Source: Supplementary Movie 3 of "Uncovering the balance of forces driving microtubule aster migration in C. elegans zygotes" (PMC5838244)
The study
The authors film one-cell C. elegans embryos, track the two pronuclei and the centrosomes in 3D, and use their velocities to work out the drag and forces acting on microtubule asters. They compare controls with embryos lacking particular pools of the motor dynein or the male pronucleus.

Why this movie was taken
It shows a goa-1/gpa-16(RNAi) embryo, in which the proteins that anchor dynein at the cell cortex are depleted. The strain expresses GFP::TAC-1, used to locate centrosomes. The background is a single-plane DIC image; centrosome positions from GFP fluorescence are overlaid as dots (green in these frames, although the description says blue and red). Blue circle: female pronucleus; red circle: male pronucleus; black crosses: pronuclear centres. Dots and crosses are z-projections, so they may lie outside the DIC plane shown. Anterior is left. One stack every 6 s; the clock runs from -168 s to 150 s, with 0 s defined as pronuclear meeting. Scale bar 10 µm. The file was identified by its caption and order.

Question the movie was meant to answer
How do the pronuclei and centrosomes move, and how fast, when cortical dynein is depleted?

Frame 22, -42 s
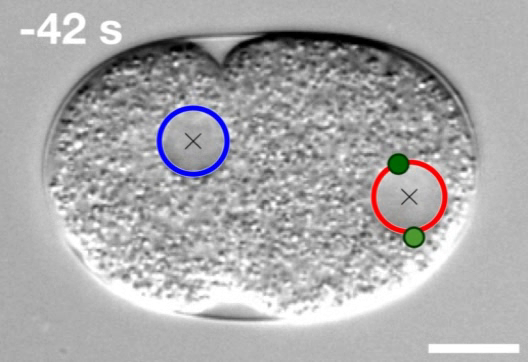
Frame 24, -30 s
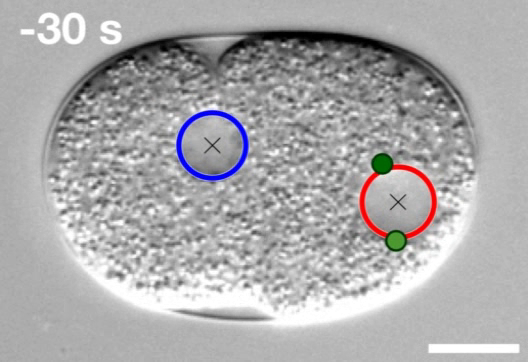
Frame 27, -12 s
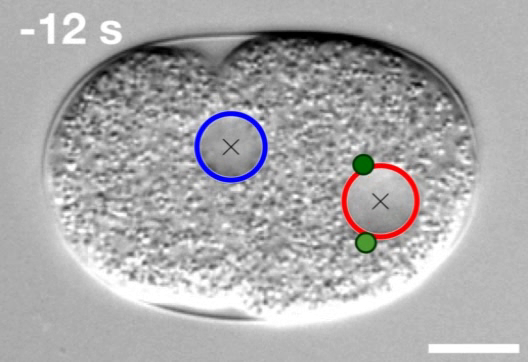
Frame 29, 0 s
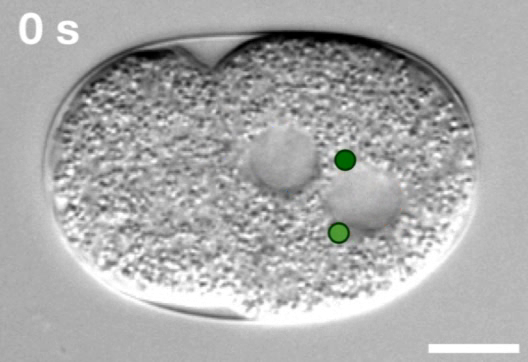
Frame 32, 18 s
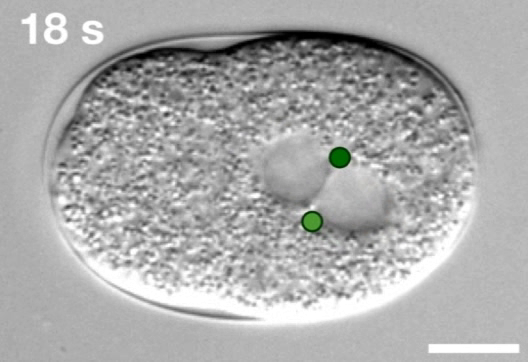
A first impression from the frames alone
The rear centrosome, farther from the female pronucleus, overtakes and becomes the anterior pole. Seen: until about -24 s the centrosome nearer the female is the more anterior of the two, by roughly 1.5-2 µm around -60 to -30 s. The pair draws level at about -18 to -6 s. The farther centrosome then leads and ends as the anterior pole. The pair turns in the same sense before contact, through the swing into the contact groove, and during the later alignment. Inference: this is not the simplest expectation, because mutual pulling by the female should favour the nearer aster. The arriving nucleus may load or shield the near aster, or an off-axis start may let the far aster grow longer anterior microtubules. Residual cortical pull or cytoplasmic flow could also bias the turn. If general, the side from which the female arrives could predict which centrosome becomes anterior.

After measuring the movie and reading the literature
Female's oblique approach may set the front centrosome
In two of two worm embryos filmed with both nuclei meeting, the centrosome farther from the arriving egg nucleus overtook its partner and became the front pole, plausibly because the nuclei met at an angle, though the cause is untested.

What could not be tested comes first: no 3D tracks of further embryos were available, and no movie varies the approach angle or removes female-bound dynein while keeping separated centrosomes. The cause is therefore inferred.

When the egg and sperm pronuclei of the worm zygote meet, the two sperm asters lie in the groove between them, and the pair then turns onto the long axis. The first reader saw, in a cortical-dynein-depleted embryo, that the centrosome farther from the incoming female starts behind and becomes the front pole. This holds. The near centrosome leads by 1.74 µm at -60 to -30 s, the pair is level at -18 to -6 s, and the far one leads by 5.4 µm at +36 s and 10.3 µm at +150 s, with 0.2 µm noise. Shades do not swap, and projected separation is steady. Before -90 s the pair drifts slightly the other way. The control has the same outcome, making 2 of 2 embryos with two pronuclei meeting, though its early near lead is small against its noise and it shows no net turn before contact. The top-2 embryo, near head-on and lacking a male pronucleus, ends the other way.

The claim that this contradicts mutual pulling is not supported. The female arrives obliquely. Asters engaged symmetrically with her should settle perpendicular to that line, putting the far one in front. At contact the pair is about 21 degrees short of perpendicular in both embryos (main read by hand; control), and within 5 degrees by about +24 s. In the main movie the pair does this while the nuclei hold still. In the control nearly half of the convergence comes from the nuclei turning, so clean groove seating is shown in 1 of 2. The main pair then overshoots by 4 to 12 degrees, which groove capture alone does not explain; centering forces may contribute. Asters are not yet symmetric about the female at -6 s, and a lever-arm estimate fits one embryo only. Shielding of the near aster is not required but not excluded. Cortical pull is unlikely to be decisive, with one embryo each way.

The paper analyses midpoints and A-P translation. Figs 1a and 3a show the reversal without comment, Supplementary Figs 1 and 2 plot midpoints, and rotational analysis was deferred in review. Groove placement and rotation are known, as is stochastic centriole inheritance. What is left as new is a candidate rule linking the female's side to the front centrosome, resting on two embryos viewed from the same side.

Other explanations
1. Centering force, with or without unequal anterior microtubule length: about 20% as main cause. For: the pair overshoots the groove and rotation continues to -77 deg. Against: in the main movie the pair turns relative to stationary nuclei toward the groove angle first. Not excluded.
2. Near aster loaded or shielded by the arriving nucleus: about 10%. For: after contact the near centrosome moves 10 px while the far one moves 52 px (0 to 36 s). Against: in the main movie the turn begins at about -54 to -24 s, 19-26 µm between centres. In the control it begins only after contact, which this rival would allow.
3. Residual cortical pull: about 3%. Same outcome with cortical dynein (control) and without it, 2 of 2; one embryo each.
4. Cytoplasmic flow: about 3%. Authors state actomyosin-driven flows have ceased by meeting; not measured here.
5. Projection or label error: below 4%. Stable shades, steady separation; no z data.
Separately, the far-side outcome in 2 of 2 could be chance (1 in 4 if random), and both embryos are shown with the female from the same side.

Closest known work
PMC7072840 (opened passages), nearest: review stating that the asters lie between the pronuclei perpendicular to the A-P axis and then rotate onto it. Same: groove position and rotation. Left as new: the pair crosses in order at an oblique meeting, far centrosome going anterior, in 2 of 2 embryos.
PMC10158834 (opened passages): sperm-contributed centrioles, including the older, segregate stochastically. Compatible with meeting side choosing the pole; does not examine approach side or rotation.
PMC5838244 (source, opened): A-P translation only.
PMC5552355 (abstract only; not opened): dynein/dynactin in centration; nothing on near versus far in the abstract.
Models of combined centration and rotation were searched for but not returned, so they are unchecked.

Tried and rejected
Label swap: rejected by stable shades over 54 frames. Depth tilt: made unlikely by steady projected separation. Lever-arm torque as predictor: fits the main movie (rho 0.76), fails in the control (rho 0.31, p=0.16), not relied on. Pre-contact symmetry of the asters about the female: not reached in either movie (20-21 deg residual at -6 s), trend in one of two. Zyg-12 and top-2 movies as near/far controls: not like for like; top-2 outcome is opposite. Segmentation at 0 s in the main movie failed (only the male captured) and was replaced by a hand reading; several later frames are missing or noisy in the control. No paper on a near/far rule in nine searches, which match openly licensed titles and abstracts only.

